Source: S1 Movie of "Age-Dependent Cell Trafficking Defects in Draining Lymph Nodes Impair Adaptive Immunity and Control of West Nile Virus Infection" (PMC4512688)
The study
The authors infect adult (4-month-old) and old (18-month-old) C57BL/6 mice with West Nile virus and compare their immune responses, using cell transfers and two-photon microscopy to follow lymphocytes in the lymph node draining the infection site.

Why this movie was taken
It films donor cells of both ages together in one living, anaesthetised adult recipient, infected under the skin 48 hours earlier with the milder Kunjin strain (WNV-KUN). Sorted naïve CD4+ T cells from adult (green) and old (blue) mice were dye-labelled, mixed 1:1 and injected intravenously; the caption says the node was imaged one hour later. Red is quantum dots injected into the blood, marking the vessels, which include high endothelial venules (HEV). Single panel: a 3D view in a white wireframe box, by intravital two-photon microscopy. The methods give about two 3D stacks per minute; no clock is visible in the frames checked. Scale bar 50 µm.

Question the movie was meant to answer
How do naïve CD4+ T cells from adult and old donors behave in and around the lymph node vessels, and does donor age make any difference?

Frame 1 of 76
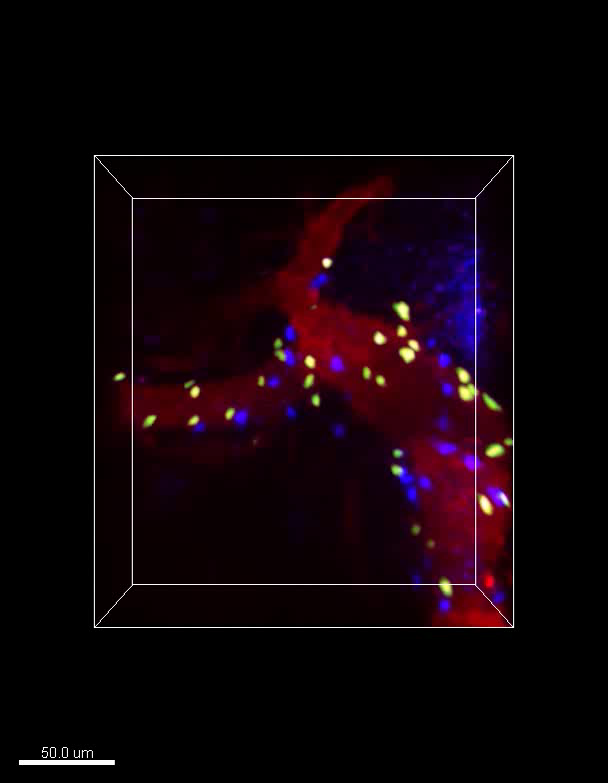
The system is the entry gate of a lymph node, where naïve CD4+ T cells leave the blood to search for antigen. In lymph nodes generally, they tether and roll on HEV endothelium through L-selectin, CCL21 signals through CCR7 to activate LFA-1, and the integrin arrests them on ICAM-1. They then crawl, squeeze through the vessel wall, often pause beside it, and migrate into the T-cell zone along stromal fibres. Two days of infection has probably already altered this node's blood flow and chemokines. Because adult and old cells share one adult host, the same vessels and the same inflammation, any difference between them should reflect the T cells themselves, apart from possible dye effects.

About an hour after transfer, both populations have reached the node and remain closely tied to its vessels. Quantum dots fill a broad, branching trunk, consistent with an HEV, and compact, mostly rounded or oval adult and old cells lie over it or line its edges, intermingled, with few in the surrounding tissue. Neither age is obviously missing from the vessel. This projection cannot separate cells inside the lumen from those in or just outside the wall, and one frame cannot distinguish arrest, crawling or crossing. The hazy old-cell-channel signal beside the trunk is probably tissue background such as collagen.

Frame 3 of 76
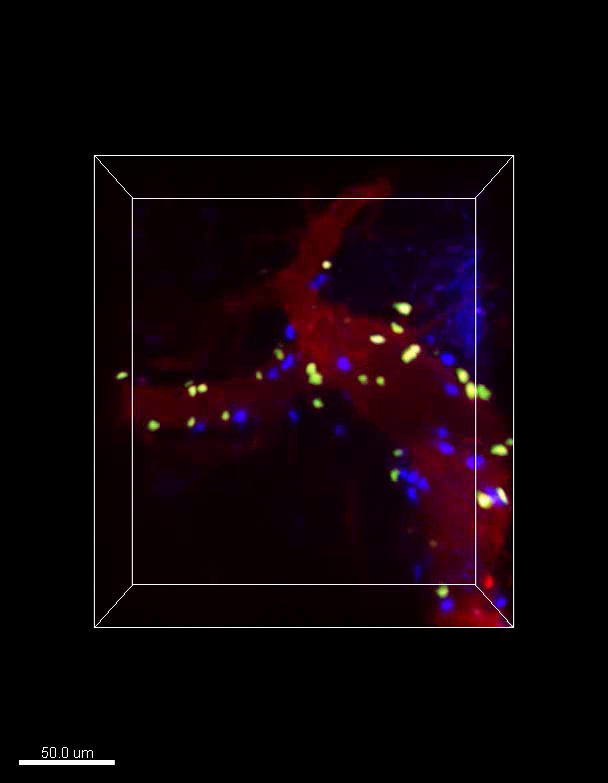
Over roughly a minute (two stack intervals), most adult and old T cells hold their places along the vessel while shuffling and reshaping, so they are attached to the wall or just outside it, not carried by flow. Cells in free flow or typical rolling would be displaced far more between stacks. The visible shifts, from almost none to about 5–7 µm, fit arrest and slow crawling, which in HEV generally depend on LFA-1 adhesion and actin-driven protrusion and contraction.

One elongated adult cell at the vessel edge shortens and rounds up as it moves against its neighbours, probably by retracting its rear. Two adult cells near the branch point come together, while old cells over the trunk also shift by several micrometres. Such close pairs may reflect shared sites on the wall, or simply overlap in depth.

Both ages show this mixture of stalling and movement; no clear age difference or completed exit into the tissue is visible yet.

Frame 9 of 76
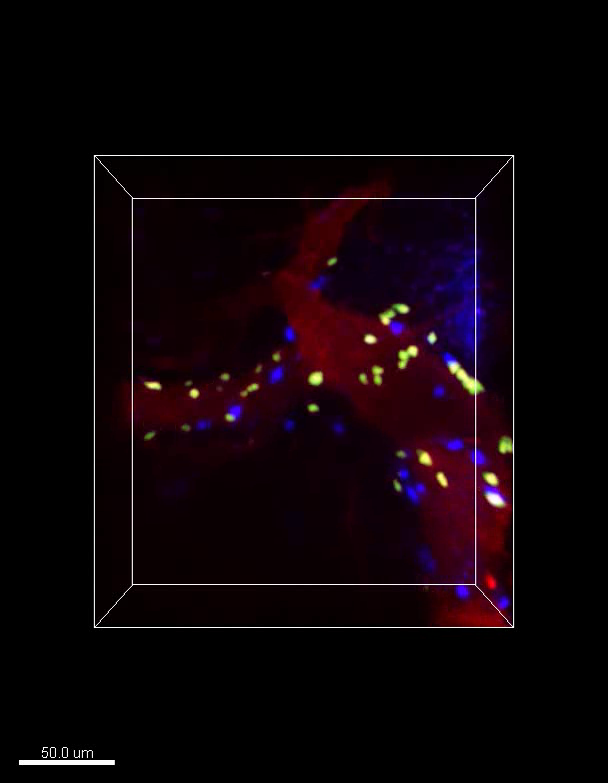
The HEV is catching new T cells from the blood while those already attached crawl along it. Over nearly four minutes, two adult cells appear one stack apart on the lower trunk and stay near where they landed, as expected if chemokine-triggered integrin adhesion halts them within seconds. An old cell similarly appears near the upper trunk edge beside adult cells and remains into the next stack.

Contact is not always lasting: an old cell that had sat over the trunk since the start vanishes between two stacks, and a fainter old-cell signal appears about 35 µm along the trunk in that one stack only. It was probably released and carried off in flow, though two separate cells are possible. Several old-cell spots also cross the upper branch in one stack only, probably one or more cells passing or rolling.

In the side branch, one adult cell advances steadily toward the junction at roughly 4.5 µm/min while another edges the opposite way, which favours active crawling over being pushed by flow. Adult cells also form a tight file along the trunk's edge with an old cell at its end, perhaps at a favoured site. Both ages arrest; these few events show no reliable age difference.

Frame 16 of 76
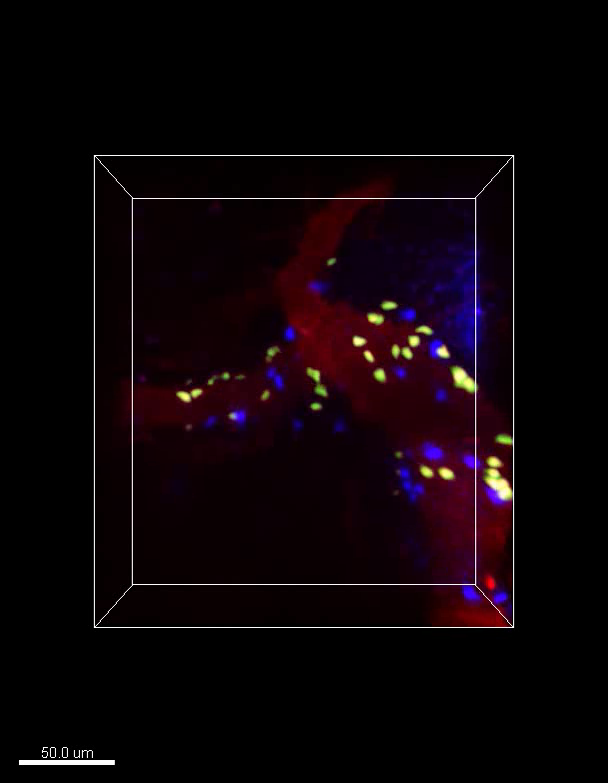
Crawling along the vessel now dominates over new landing, and individual T cells switch between stalling and moving. An old cell on the lower trunk barely shifts at first, then crosses about 10 µm of vessel in the last few stacks. The adult cell in the side branch keeps crawling, slightly slower at roughly 4 µm/min, until it abuts a nearly stationary adult cell. At the trunk's edge an adult and an old cell leave the file together and advance about 10 µm, perhaps following the same adhesive or chemokine cues.

Contacts between adult cells are often brief: two on the lower trunk meet, look fused, then part. Near the branch point one compact adult signal resolves into two, most likely overlapping cells separating, since naïve cells would not divide this soon. Others gather around an old cell on the lower trunk.

A newly detected old cell over the trunk persists for two stacks, possibly a fresh arrest. Another shifts outward at the upper edge, but exit is unproven. Both ages stall and crawl, without a clear difference.

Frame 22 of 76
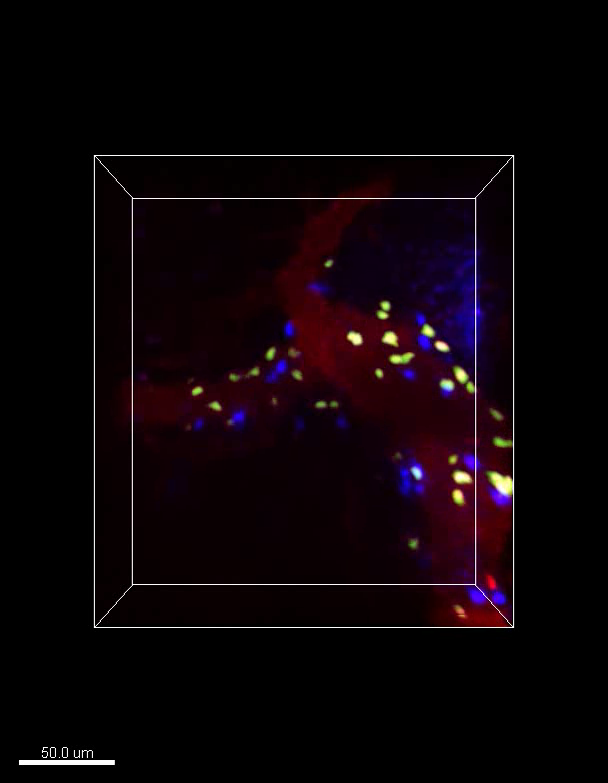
Both donor ages keep crawling along and around the vessel, a search that in HEV generally precedes crossing. In the side branch, the adult cell that had met a stalled adult cell appears to slip past it and continue toward the junction, about 15 µm in nearly four minutes, so a neighbour need not block its path. Two adult cells also move in file along the trunk's outer edge, roughly 10–13 µm.

On the lower trunk, an old cell crawls toward a nearly stationary old-cell group at the vessel margin and comes to overlap an adult cell, probably by chance or at a shared site. Other adult cells elongate and bend over the trunk, consistent with actin-driven crawling.

Beside the branch point, two adult cells pair just outside the labelled vessel, near two slow old cells; they may be perivascular, but no crossing was seen. Adult cells newly appear on the lower trunk, probably landing or entering the imaged depth. Still no clear age difference.

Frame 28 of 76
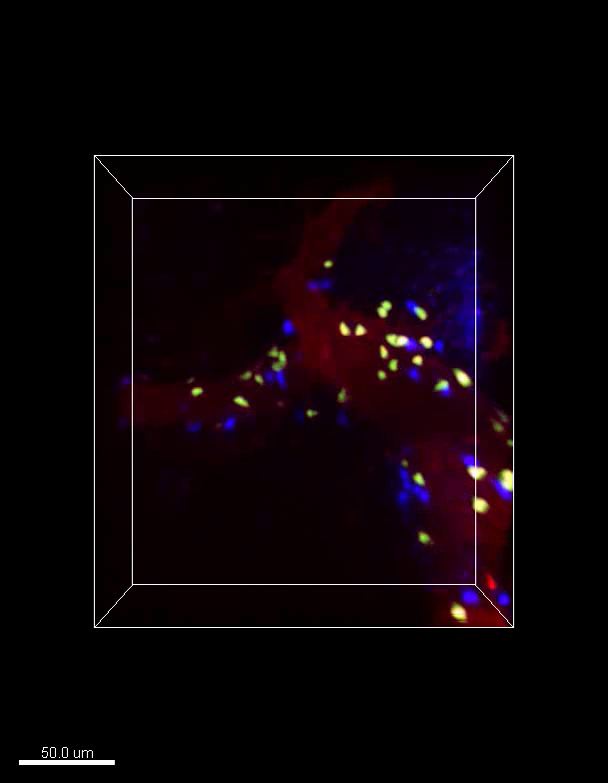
T cells of both donor ages stay on the vessel and keep crawling, and their close groupings repeatedly form and dissolve. In the side branch, one adult cell continues toward the junction, about 13 µm in nearly four minutes, while an old cell edges roughly 5 µm the other way. Opposed directions within one branch again suggest self-driven motility rather than flow. On the lower trunk, an adult cell elongates, then advances about 12 µm.

Over the upper trunk, compact adult signals resolve into separate cells while an old cell slides about 6 µm toward them. Near the junction, adult cells converge on old ones. The adult–old overlap on the lower trunk comes apart, so it was temporary contact or a passing in depth.

At the upper margin, an adult cell stretches and follows an old cell outward, each moving 6–8 µm. They are candidates for early exit, but wall crossing is not resolved. Still no clear age difference.

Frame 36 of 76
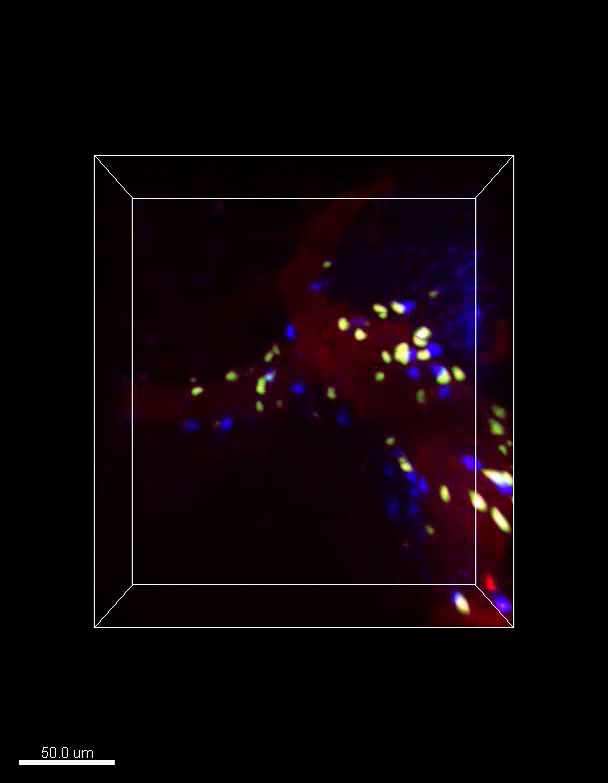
T cells keep arriving and patrolling the vessel at both donor ages, and the clearest change is stronger polarisation of adult cells on the lower trunk. One rounded adult cell stretches and advances roughly 10 µm along the vessel, as expected when actin pushes the front and myosin pulls in the rear. Two more adult cells appear there at different times and remain, probably fresh arrests or cells entering the imaged depth. An old cell appears at the far end of the side branch, edges a few micrometres away from the junction over four stacks, then vanishes, either released into flow or gone past the nearby edge of the imaged field.

Adult cells in that branch again move about 8–10 µm in opposite directions. Near the junction, an old cell leaves its adult neighbours and travels about 11 µm, while the old group at the lower margin loosens, some cells edging away from the vessel. That fits early perivascular spread, but no wall crossing is resolved.

The upper-margin pair suggested earlier as exit candidates instead pass each other along the margin, weakening that reading. No consistent age difference appears.

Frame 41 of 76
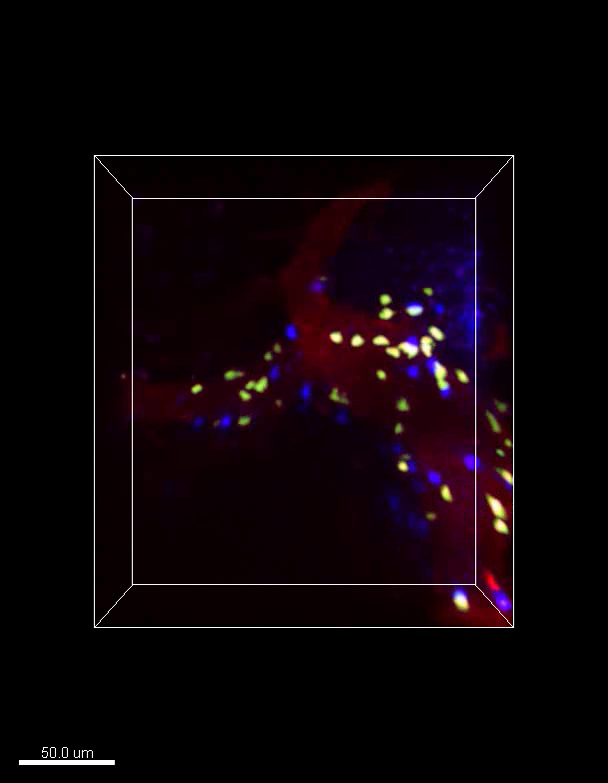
T cells of both ages keep crawling on and around the vessel, and their groupings reshuffle rather than grow. Over the upper trunk, a compact adult cluster spreads into a loose file as one cell moves about 8 µm toward the branch point. Another adult cell leaves the group's far side and comes to overlap an old cell at the upper margin, whose former adult neighbour draws away. Such partner switching fits brief contacts on shared routes better than stable adhesion between T cells.

In the side branch, an adult cell travels about 12 µm away from the junction to sit beside nearly stationary old cells. On the lower trunk, an adult cell rounds up, re-elongates and advances about 10 µm, consistent with cycles of actomyosin contraction and protrusion.

An old cell leaves the lower-margin group and moves about 7 µm back over the vessel, so my suggestion of perivascular spread there looks weaker. The longest moves here are adult, but stationary cells of both ages remain, too few to establish an age effect.

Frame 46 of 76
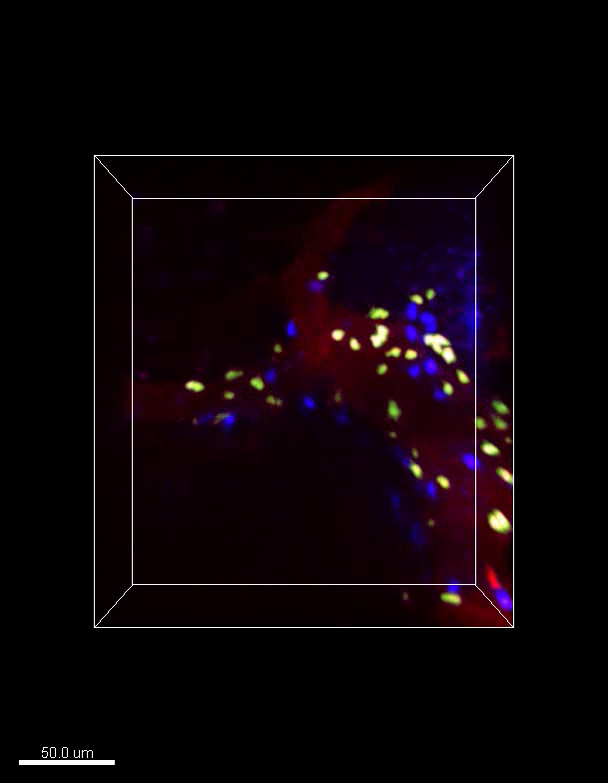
The T cells remain adherent and motile, and their mixed groups on the upper trunk sort themselves apart through individual crawling. The overlapping adult and old cells at the upper margin separate within about a minute. Adult cells in the trunk file then draw toward its two ends, exposing a loose column of old cells between them. Those old cells were mostly present already, so this is redistribution rather than a wave of old-cell arrivals, and likely chance rather than recognition by age.

In the side branch, an adult cell travels about 11 µm away from the junction and slides across a nearly stationary old cell, while the neighbouring adult group scatters in both directions. On the lower trunk, an adult and an old cell pass each other, each moving about 6 µm, whereas two adult cells converge and stay side by side. Extra adult cells become visible there, by landing or a change in depth.

Some of the longest moves are again adult, but old cells also crawl 6–8 µm. No exit or clear age effect is resolved.

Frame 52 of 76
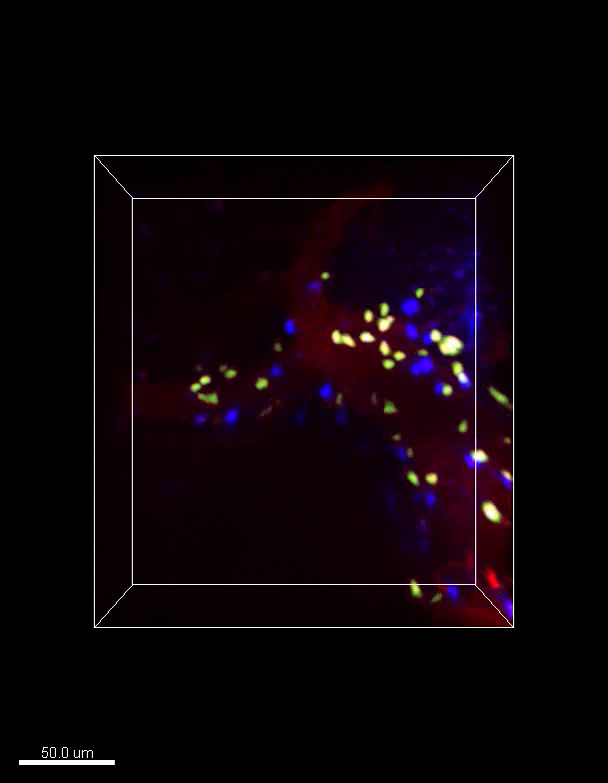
T cells of both ages stay attached and keep crawling, and an old cell now makes one of the longest moves. It advances about 10 µm over nearly four minutes from the junction's lower margin onto the vessel, speeding up after a slow start. That weakens my earlier hint that the longest moves belong to adult cells, and shows that at least some old cells can crawl at a comparable pace.

In the side branch, an adult cell leaves the old cell it overlapped and travels about 12 µm to join adult cells farther from the junction. On the upper trunk, an adult cell peels off a cluster toward the branch point, while two pairs of old cells converge, so both ages group and disperse. An old cell newly appears beside an adult at the trunk's edge and persists, a possible arrest or move in depth. On the lower trunk, one adult closes on an old cell as another crawls about 9 µm away. No exit is resolved.

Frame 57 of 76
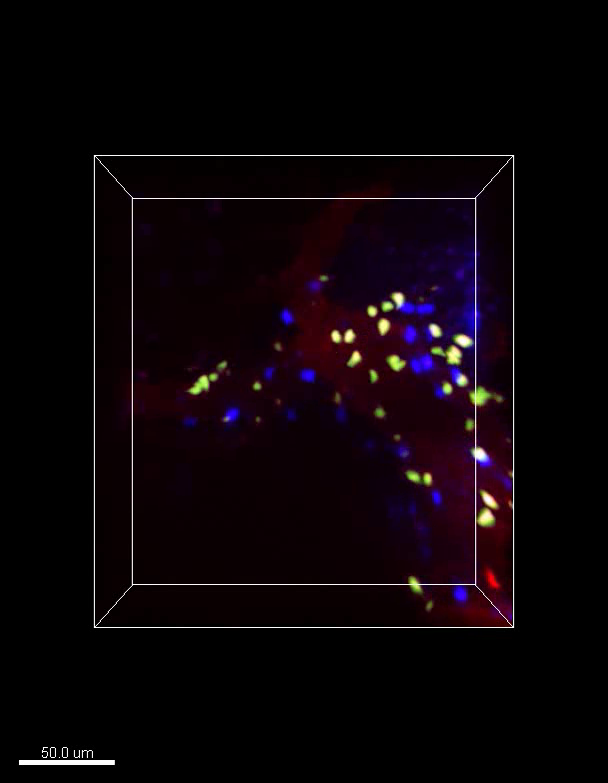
T cells of both ages keep up active crawling, and the old cell that had moved onto the vessel at the junction keeps going but veers, curving back across the mouth of the side branch. It covers another 12 µm or so in a little over three minutes, near 4 µm/min, close to the steady adult crawler seen earlier in the side branch. Reduced motility therefore cannot be universal among old cells.

On the upper trunk, neighbouring adult cells travel about 11–14 µm in opposing directions: two toward the upper margin, one of which reaches old cells, and another toward the lower edge. That divergence argues against flow carrying them. A thin adult cell at the lower margin rounds up and moves about 12 µm inward over the trunk, away from the tissue.

Two adult cells converge and stay overlapped, while a compact old signal at the upper margin resolves into two, probably cells sliding apart. In the side branch, loosely spread adult cells close into a file beside nearly stationary old cells. Stalling continues at both ages, and no exit is resolved.

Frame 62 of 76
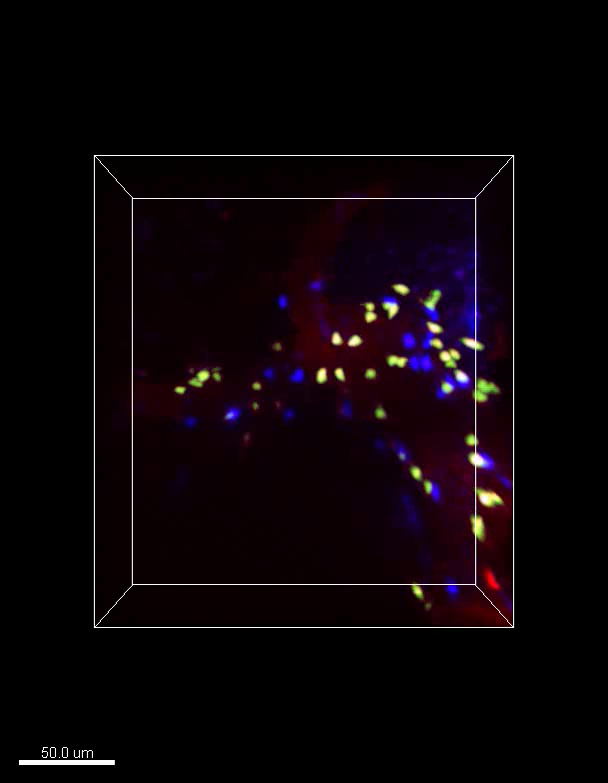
The HEV appears to capture another naïve T cell while those already attached keep crawling. An adult cell suddenly appears near the branch point, beside an old cell, with two spots joined by a faint streak. By the next stack only one spot remains, and it stays almost still. This fits a cell rolling or hopping during the scan, then arresting as integrins engage, though two separate cells are possible.

At the upper margin, two neighbouring old cells part. One slides about 7 µm while an adult cell climbs roughly 9 µm to meet it; the other becomes overlapped by an adult cell newly visible there. At the junction, two old cells move about 5–8 µm in different directions. In the side branch, the packed adult file spreads, its far cell advancing about 8 µm away from the junction. On the lower trunk, two adult cells swing into line and touch an old cell, possibly following a shared track.

Landing is clearest for an adult cell, but one event cannot indicate an age difference. No exit is resolved.

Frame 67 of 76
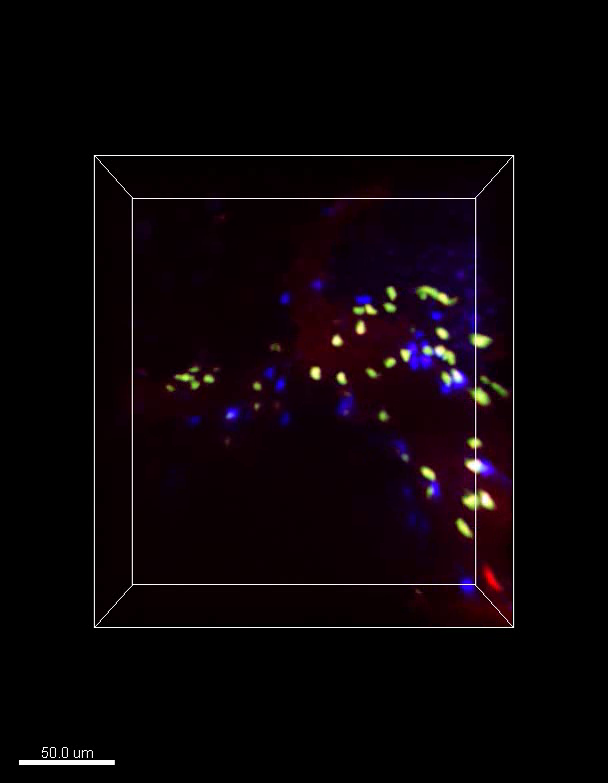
T cells of both ages keep crawling, and an old cell again moves nearly as fast as the quickest adults. At the upper margin, it slides out from under an adult cell and covers about 13 µm toward the branch point, steadily at about 4 µm/min. A neighbouring adult cell travels about 12 µm the opposite way to join other adults in an elongated adult signal. Opposite runs along one margin again point to self-driven motility. The adult cells there now lie roughly 5–15 µm outside the trunk's edge, where a faint fine vessel also runs, so they are the best candidates yet for cells outside the trunk.

Another old cell crawls about 10 µm from the junction toward the side branch, whose adult file loosens. Over the trunk, old cells draw together as adult cells enter their group, so the earlier age-sorted column was temporary. At the junction's lower margin, an old cell appears beside another and seems to persist, a possible landing.

On the lower trunk, one adult signal resolves into two, probably cells separating. An adult cell near the imaged edge fades gradually, more like leaving the imaged depth than sudden release. Wall crossing itself remains unresolved.

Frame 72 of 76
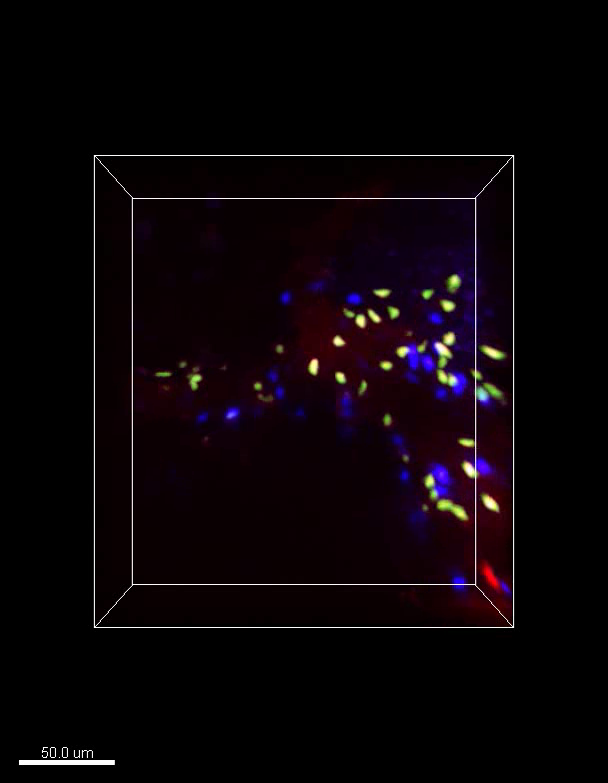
The HEV probably captures an old T cell this time. On the lower trunk, old-cell signal beside a mixed old–adult pair enlarges sharply within one stack and then stays for at least four more, as expected if integrins stop a cell within seconds, though a move in depth could look the same. Together with the adult landing seen earlier, this suggests that cells of both ages can still arrest here. A second old cell emerges beneath an adult at the trunk's edge and also persists, by either route.

Just below the first old cell, an adult cell crawls steadily across about 13 µm in a little over three minutes, while another closes in by about 7 µm until they lie end to end. At the upper margin, the long adult signal resolves into separate cells, so it was a chain rather than one stretched cell; one moves outward to roughly 15 µm or more beyond the trunk's labelled edge. It may have left the vessel or be following the fine vessel there, but no old cell makes as clear an outward move. Over the trunk, an adult crawls about 9 µm while several neighbours of both ages barely shift.

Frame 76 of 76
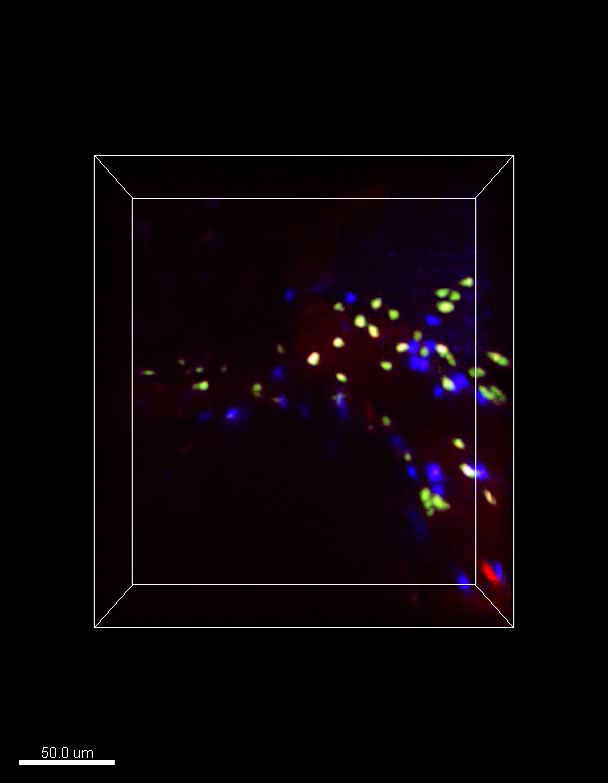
T cells of both ages remain adherent and keep crawling to the end, with adult cells now converging on the lower trunk. Over about two and a half minutes, the end-to-end adult pair breaks up, its farther cell doubling back about 11 µm, while another adult crawls in from the opposite side to form a tight cluster beside the old cell thought to have landed earlier. That old cell stays put, which strengthens the case for arrest.

Near the junction, an adult cell crawls about 13 µm and dims as it comes to overlap an old cell; another on the lower trunk thins and weakens. Both may be moving deeper or squeezing into the wall. Over the upper trunk, an old cell emerges beside an adult, probably uncovered rather than landing.

At the upper margin, a few adult cells end roughly 10–20 µm beyond the trunk's edge, one having crept there from the edge over the last 15 minutes. They have probably left the trunk, although the wall is unlabelled and a fine vessel runs nearby.

Across roughly 48 minutes, cells of both ages arrest, stall and crawl at up to about 4–5 µm/min, mostly near the vessel. The clearest outward moves are adult, but this single projected field cannot prove an age difference in crossing.

